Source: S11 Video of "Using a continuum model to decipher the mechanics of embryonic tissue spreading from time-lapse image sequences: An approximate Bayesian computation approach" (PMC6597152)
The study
The authors cut animal cap ectoderm (a surface epithelial layer over deep mesenchymal cells) from Xenopus laevis embryos at about stage 10, culture it on a fibronectin-coated substrate, film it from above and fit a 2D continuum mechanical model to each explant.

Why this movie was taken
It sets one model-building explant (Explant #14, size group II, initial area 1.12 mm²) beside a simulation run with the lowest-error parameter set found for that explant. Left: brightfield stereoscope image of the unlabelled, naturally pigmented explant, with the experimental edge (light yellow dots) and simulated edge (dark red line). Right: absolute difference between experimental and simulated density ratios (each frame versus 25 min later) at each grid node; colour scale 0 (pale yellow) to above 1.8 (black). Errors for each time point are printed below: D for the boundary, P for density ratios. Frames 5 min apart, 0 to 570 min. Scale bar 500 µm.

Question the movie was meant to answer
How do the explant's outline and interior change over time, and how do the simulated edge and density ratios compare with the experimental ones?

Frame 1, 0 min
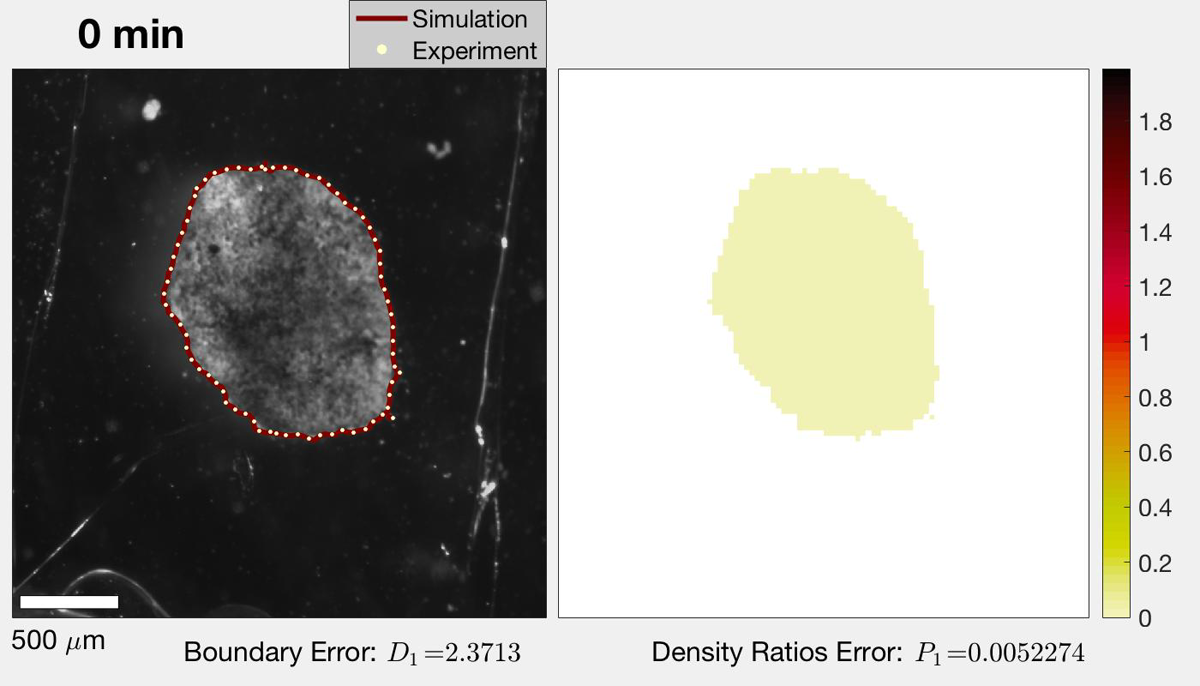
The sheet is a piece of *Xenopus* animal cap ectoderm, cut at about stage 10 and laid on fibronectin. In the embryo this tissue thins and expands during epiboly, as superficial epithelial cells flatten and deep cells intercalate radially [PMC4865533], helping to cover the embryo. In explants like this, deep mesenchymal cells are thought to grip fibronectin through integrins and crawl outward at the margin, while cadherin adhesion and actomyosin tension hold the sheet together and resist stretching. The experiment asks whether a 2D continuum balance of edge traction, tissue elasticity and substrate adhesion can reproduce that spreading.

At time zero the tissue is compact and has not visibly spread. It forms an irregular oval about 1.2 by 1.4 mm, whose straight sides and corners probably preserve the cuts. Natural pigment mottles the epithelium, giving a texture from which local stretching can be estimated; single cells and any protrusions beneath the edge are not resolved. The simulated edge lies on the experimental one because the model starts from this outline, and the density-ratio map sits uniformly at its lowest level. The printed boundary error of 2.37 does not fit outlines that coincide, so I would not read it as a starting mismatch. The visible agreement is a starting point, not yet evidence that the mechanics are right.

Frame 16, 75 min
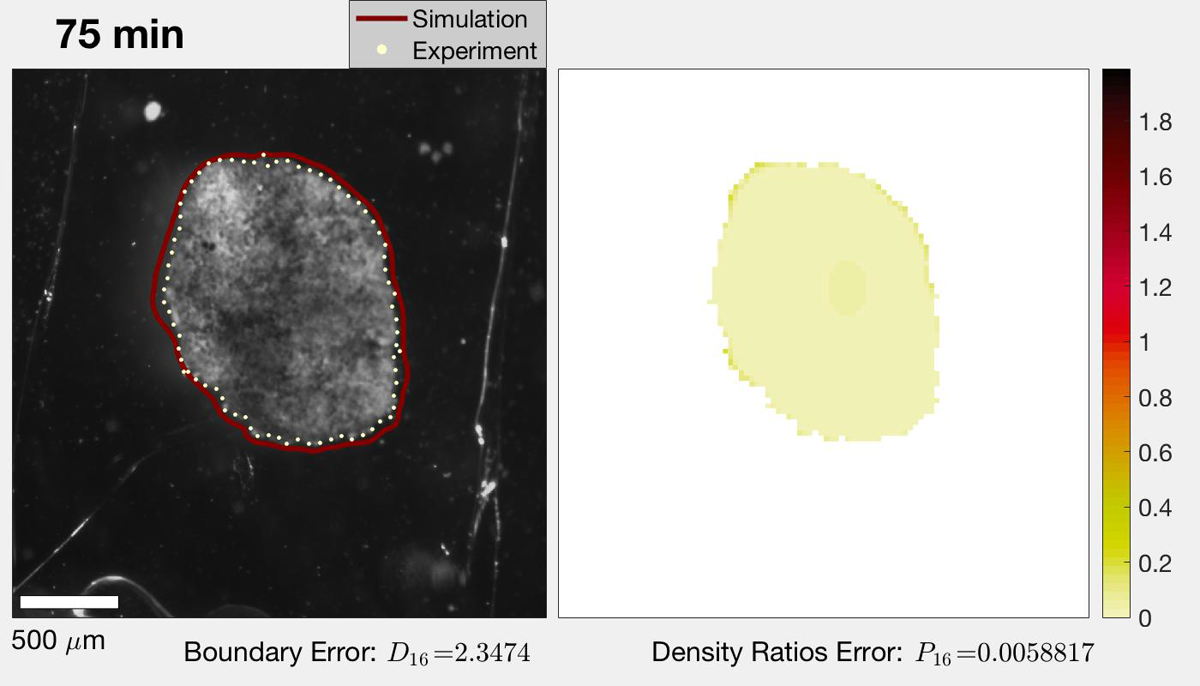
The explant makes a small early advance and then almost stops at its margin, while its pigmented surface keeps stretching. The footprint gains about 7% in the first 25 min but only about 3% more by 75 min. Most of the edge moves out 20–50 µm, most at the upper left and lower left, and the blunt left point hardly moves. Deep cells at the margin are probably still attaching to fibronectin and organising protrusions, though sheet tension could equally hold the edge; neither is resolved.

The pigment patches keep their arrangement but separate, so the visible surface expands about 15% in area, more than the footprint. A domed, freshly cut cap may be flattening, or its rim may be tucking under as the centre relaxes; a view from above cannot tell.

The model tissue moves sooner and more evenly, about 60 µm outward on all sides, as expected if edge traction acts at full strength from the start. Boundary error therefore climbs from 0.68 at 5 min to 2.35. Density-ratio error also rises by half, from about 0.0038 to 0.0059, even though the early rim mismatches fade; a very faint central oval comes and goes from about 55 min.

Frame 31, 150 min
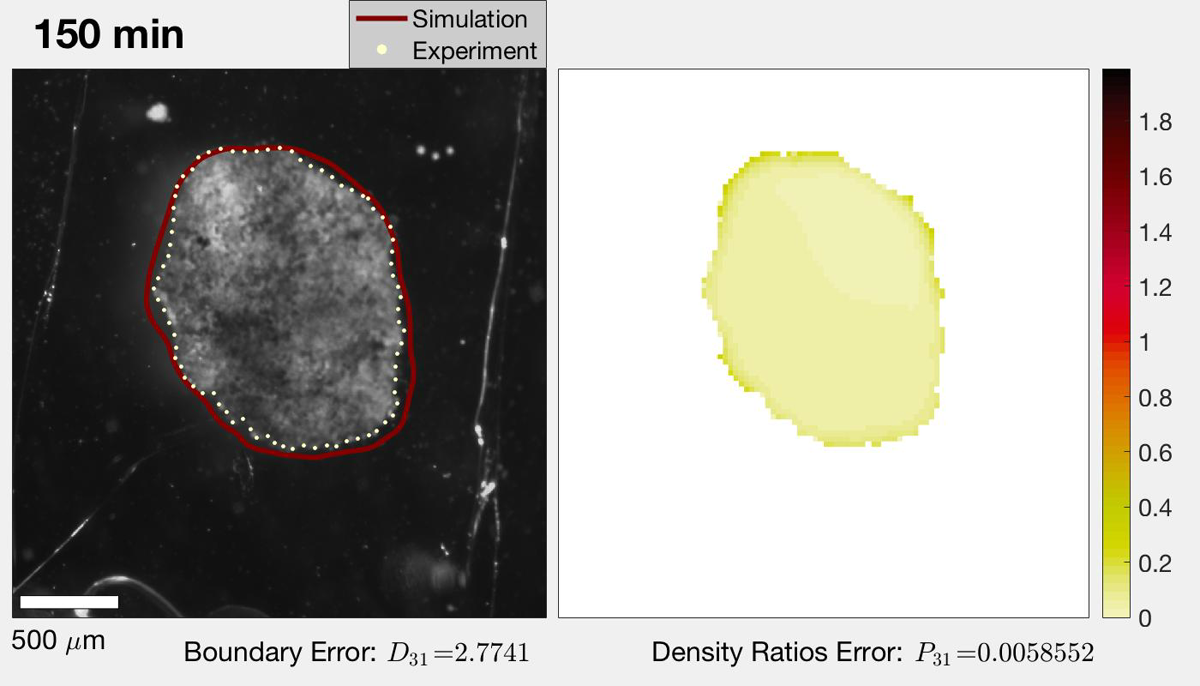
The explant leaves its stall in this interval. Its margin is nearly still until about 110 min, then accelerates to roughly 50 µm per hour by 125–150 min, about twice the model's steady pace. Boundary error climbs to 3.16 at 125 min and falls to 2.77 at 150 min even though the simulated edge keeps moving. Advance is uneven: the upper end gains roughly 45–50 µm and nearly meets the simulated edge, the left point gains about 25 µm, and the lower right only about 10 µm. Marginal deep cells have probably built adhesions and traction on fibronectin at different rates around the edge, though uneven cutting or contact with the substrate could do the same.

The pigment patches keep their relative positions, and the centre spreads by about 14% in area while tissue nearer the margin spreads by only about 5%. The middle of the sheet is therefore thinning or flattening ahead of its edge, which edge pulling alone does not readily explain; cell flattening or radial intercalation could contribute. A faint density-ratio mismatch appears at the upper left about 120 min, moves over the centre and covers most of the interior by 150 min. It stays below 0.1 except at the rim, and P rises to 0.0067 at 110 min before returning to 0.0059.

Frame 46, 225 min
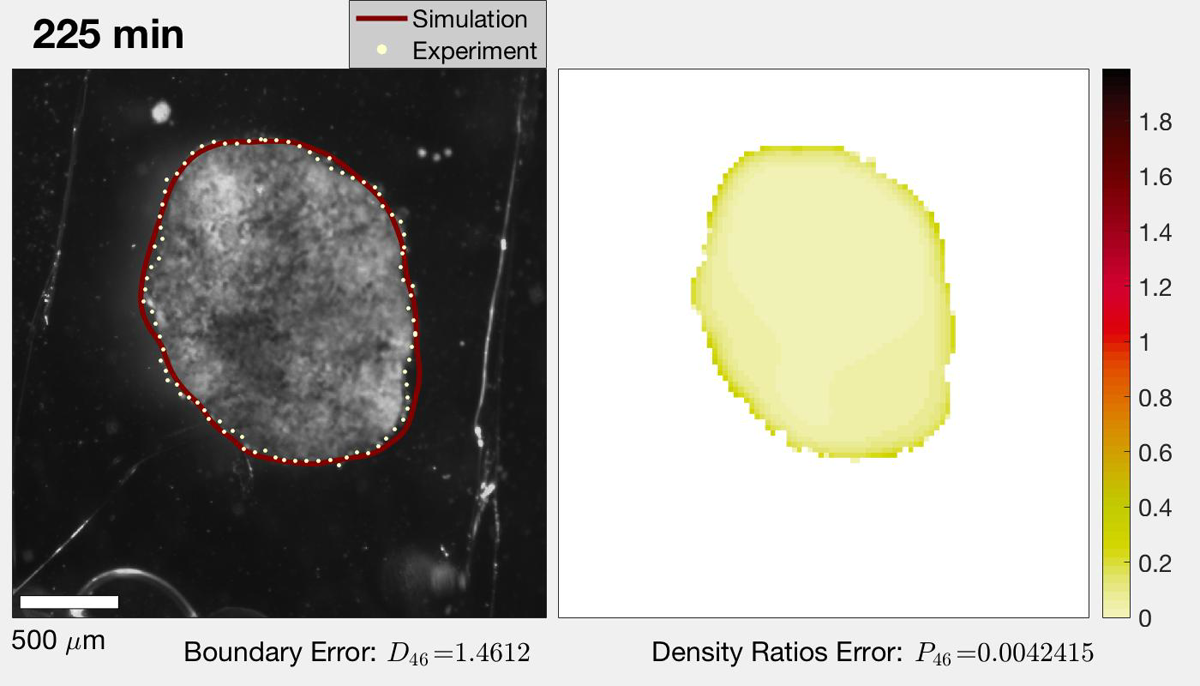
The explant is now spreading at about twice the model's speed, so its margin has nearly caught up. Over 75 min its edge gains roughly 45–70 µm around the whole outline, against about 33 µm for the simulated edge, and its footprint grows 19% against the model's 9%. The surge is strongest until about 200 min, near 60 µm per hour, then eases. Boundary error falls steadily from 2.77 to 1.46. The remaining lag is mainly at the lower right. Marginal deep cells probably now exert well-established traction around most of the edge, though relaxing sheet tension could also speed the advance.

The large pigment patches keep their arrangement, so the tissue expands without visible tearing. Stretch has moved outward: pigment nearer the margin spreads by about 14% in area, while the centre spreads by only about 6%. That pattern fits a sheet pulled from its edge, with the interior resisting or following late. Interior density-ratio mismatch fades and P drops to 0.0042, while a mismatch band strengthens along the rim, suggesting that tissue and model deform differently there; an absolute difference cannot say which thins more.

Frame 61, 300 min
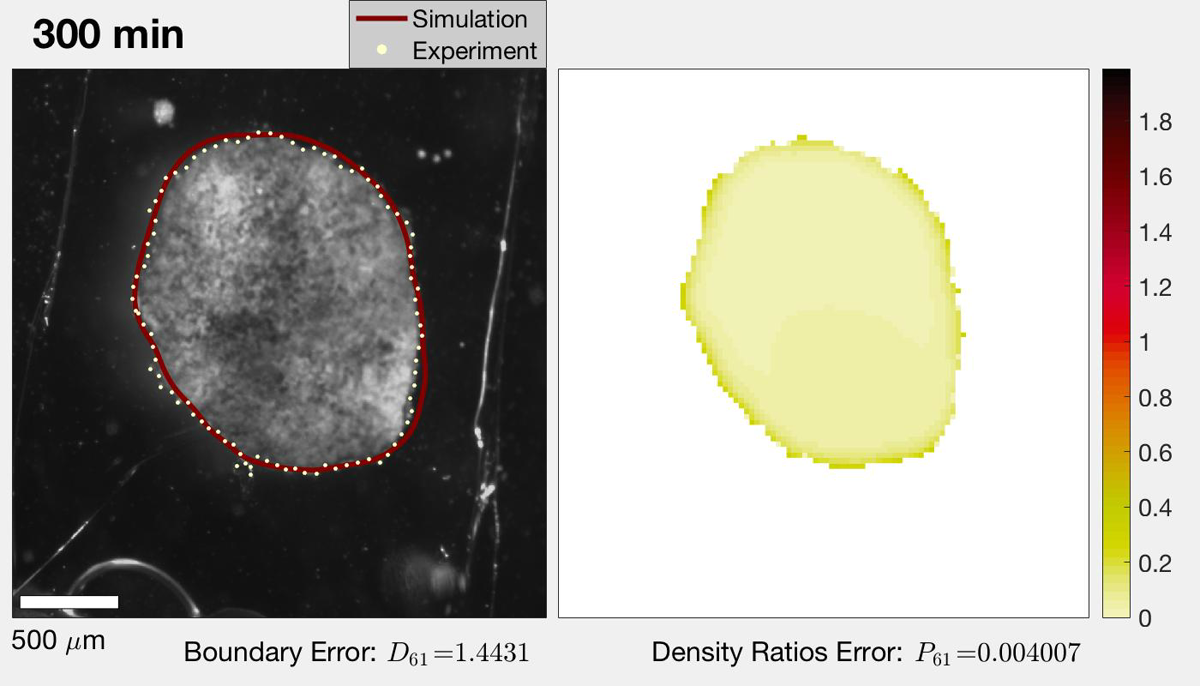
The explant's overall spreading slows to nearly the model's pace, about 25–35 µm per hour, so the catch-up phase is over. The advance is uneven: the left point and lower left gain about 40–60 µm and the right flank about 30–40 µm, while the upper end gains only about 25 µm and its traced upper left shoulder makes no headway. Edge traction working against sheet elasticity and substrate adhesion could give such a pace, but matching average speeds cannot identify those forces uniquely.

Boundary error bottoms out near 1.34 at 250 min, then creeps back to 1.44 because local mismatches persist. The margin slightly leads the model on the lower left and upper right flanks, lags by about 40 µm at the lower right, and begins to trail at the upper left. Marginal deep cells probably pull or adhere unevenly, which a model with uniform edge traction would miss; a few outlying points at the bottom follow a strand beside the tissue and inflate the error.

The pigment patches keep their arrangement, so the sheet remains cohesive. Stretch still favours the outer tissue, about 9% in area against 3–5% at the centre. P holds near 0.004, with mismatch still concentrated at the rim; the faint lower interior patch changes from frame to frame.

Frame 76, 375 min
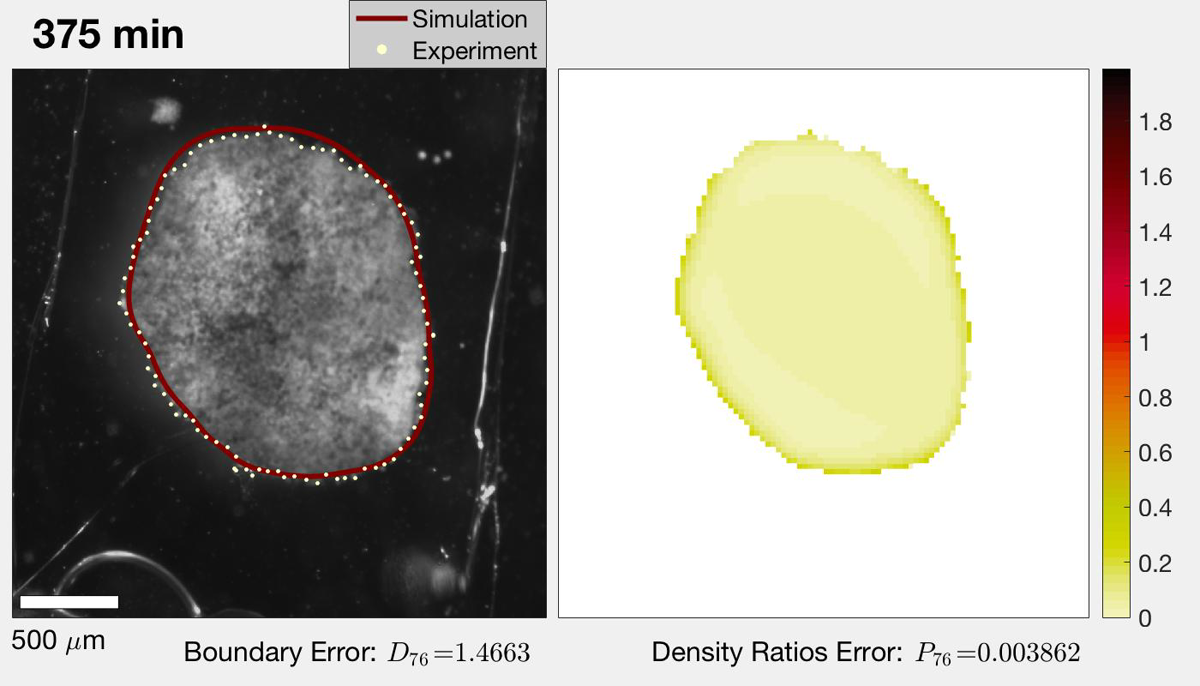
The explant keeps spreading, but its margin advances unevenly. The left point gains about 50 µm and the lower and lower right margins about 30–45 µm, while the upper end gains only about 10 µm; the simulated edge gains about 31 µm everywhere. The lower right closes roughly half its gap, and the upper end and shoulders now trail by about 40 µm on screen. Debris fixed to the dish shows that the whole field has slid about 17 µm toward the explant's lower end since the start, so that much of the upper lag belongs to the field, but the slowing there is real. Marginal cells at the upper end may pull less or grip less firmly; locally stiffer tissue or poorer substrate contact could also hold it back.

These opposing local changes nearly cancel: boundary error sits on a plateau of about 1.50–1.52 from 325 to 350 min and returns to 1.47. The large pigment patches move apart slightly but keep their order. The centre now stretches at least as much as tissue nearer the margin, about 10% in area against 7%, reversing the edge-led pattern. P drifts down to 0.0039; a faint mismatch broadens across the interior but stays below 0.1, so the slow upper margin has no clear counterpart in the bulk deformation.

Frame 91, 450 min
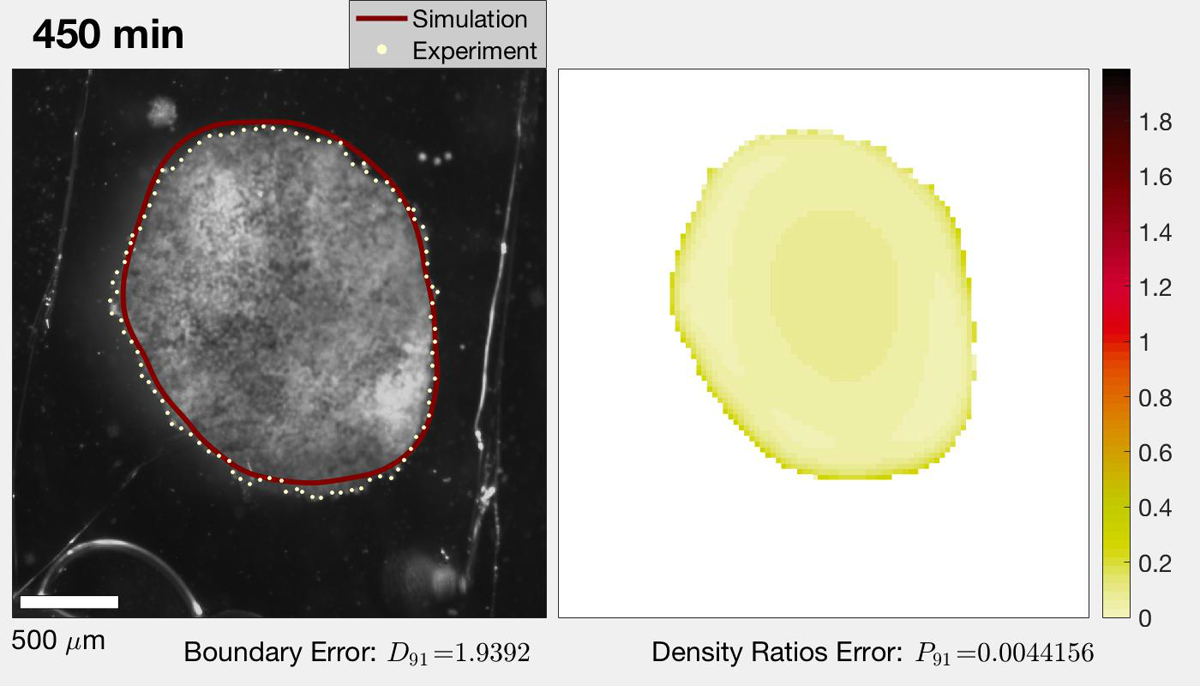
The explant keeps spreading, a little faster than the model around most of its margin. Its edge gains roughly 30–55 µm against about 31 µm for the simulated edge, most at the left point and lower end; the upper end moves again, by about 40 µm over the dish, while the upper left shoulder stays slow. On screen the tissue overshoots the model at the left and below and trails it by 40–50 µm at the top. Part of that lopsidedness is the field itself, which fixed debris shows has slid about 25 µm toward the lower end. Allowing for it, the left point still leads by about 60 µm and the upper end trails by only about 15–30 µm. Marginal deep cells probably sustain stronger traction, or meet less resistance, at the left. Boundary error climbs from 1.47 to 1.94, partly because of the slide.

The pigment patches hold their order, but the centre now spreads fast, about 18% in area over 75 min against about 8% nearer the margin and 8% for the model's whole outline. From about 400 min, a central oval of density-ratio mismatch enlarges and P rises to 0.0044. It stays below 0.1 and its sign is hidden, yet the pigment suggests that the tissue centre is thinning faster than the model's. Cell flattening or radial intercalation there could drive this, as could slackening resistance to edge pull.

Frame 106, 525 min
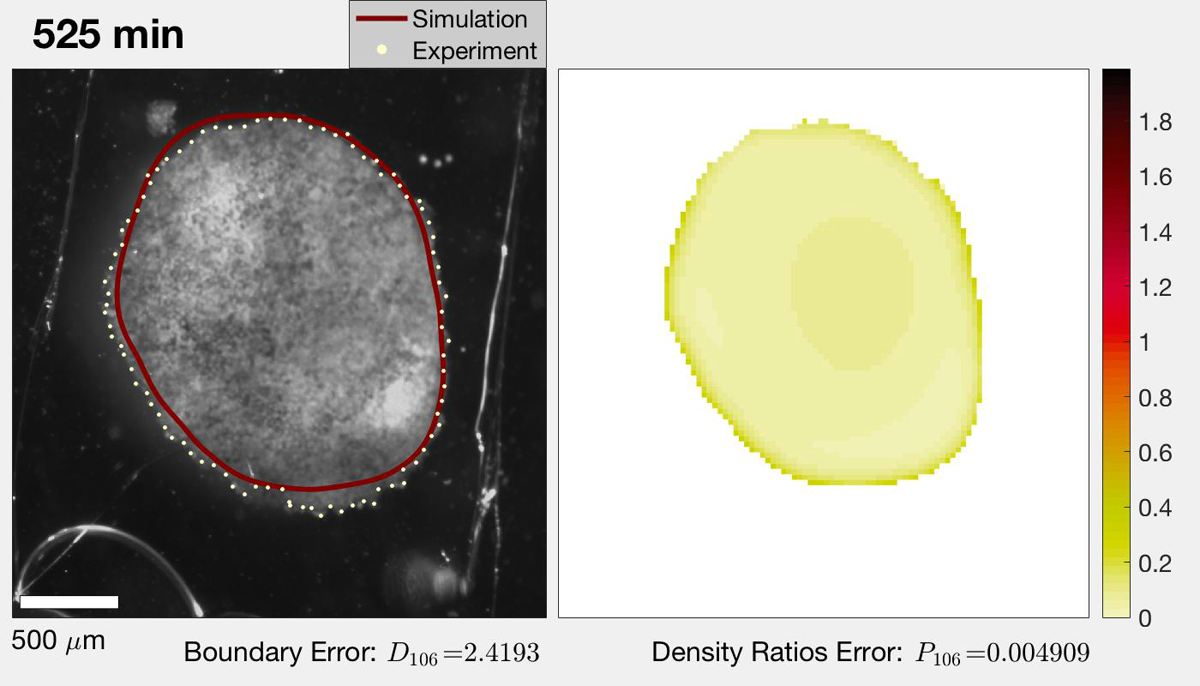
The explant now outruns the model around nearly its whole margin. Over 75 min its edge gains roughly 35–60 µm relative to the dish, at about 43 µm per hour against 27 for the model. The lower end looks fastest on screen, gaining up to about 75 µm, but fixed debris shows the field sliding 12 µm that way in this interval and about 37 µm since the start. Allowing for this, the upper end advances as fast as the lower end and is now level with or ahead of the simulated edge, except at the upper left shoulder. A dim fringe extends beyond the pigmented sheet at the lower end; it is probably thin marginal tissue, perhaps deep cells crawling ahead of the epithelium, though single cells are not resolved. A fixed, locally stiff upper region now seems less likely.

Boundary error climbs steadily from 1.94 to 2.42, mainly because the tissue leads. Rising traction or falling resistance could sustain this speed, which constant model parameters may miss.

The pigment patches keep their order, while the centre spreads by about 22% in area against 6–7% nearer the margin and under 8% for the model outline. The tissue is thus expanding fastest in its middle, probably thinning there faster than the model. P rises to 0.0049; the central mismatch oval stops enlarging and shrinks slightly, while faint mismatch extends across the surrounding interior and rim.

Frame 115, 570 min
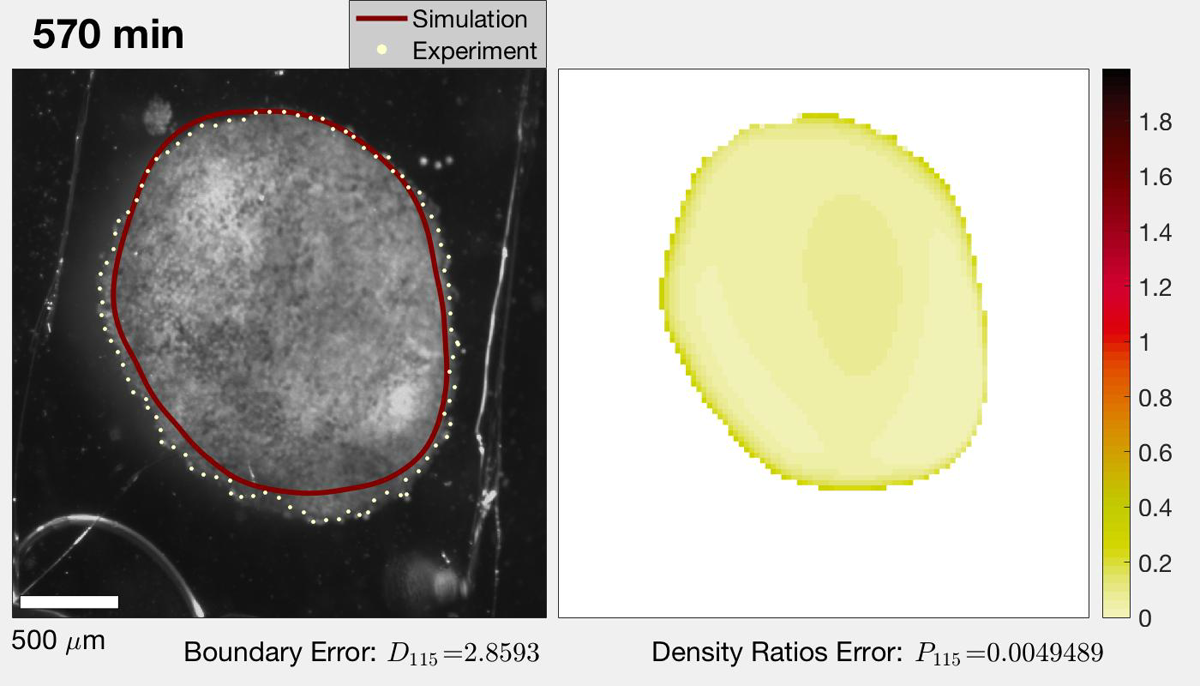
The explant is still spreading at the end of the movie and still outruns the model, at about 40–55 µm per hour against 27. Relative to the dish its upper end and right flank advance about 35–45 µm, while the lower end and lower left gain about 20–30 µm, close to the simulated 20 µm. Boundary error climbs to 2.86. On screen the lower end leads by over 100 µm and the upper end merely touches the simulated edge, but fixed debris shows that the field has slid about 45 µm downward. Allowing for that, the tissue leads nearly all round, by about 20–80 µm.

A dim, scalloped fringe now borders the lower left and right flank too. Marginal deep cells have probably spread or crawled beyond the pigmented epithelium in small groups, producing lobes that a smooth continuum edge cannot make.

The pigment patches keep their order. The footprint has expanded roughly 2.3-fold without visible tearing, and the pigmented interior about 2.5-fold, presumably by cell flattening and intercalation, which are not resolved here. The centre still spreads faster than the model's outline, about 11% in area over 45 min against 4%. P peaks at 0.0051 at 555 min, then eases to 0.0049, and the central mismatch shrinks, then partly regrows as an elongated patch. Low P does not show that the model captures bulk stretching, because a small difference in each 25-min comparison accumulates.

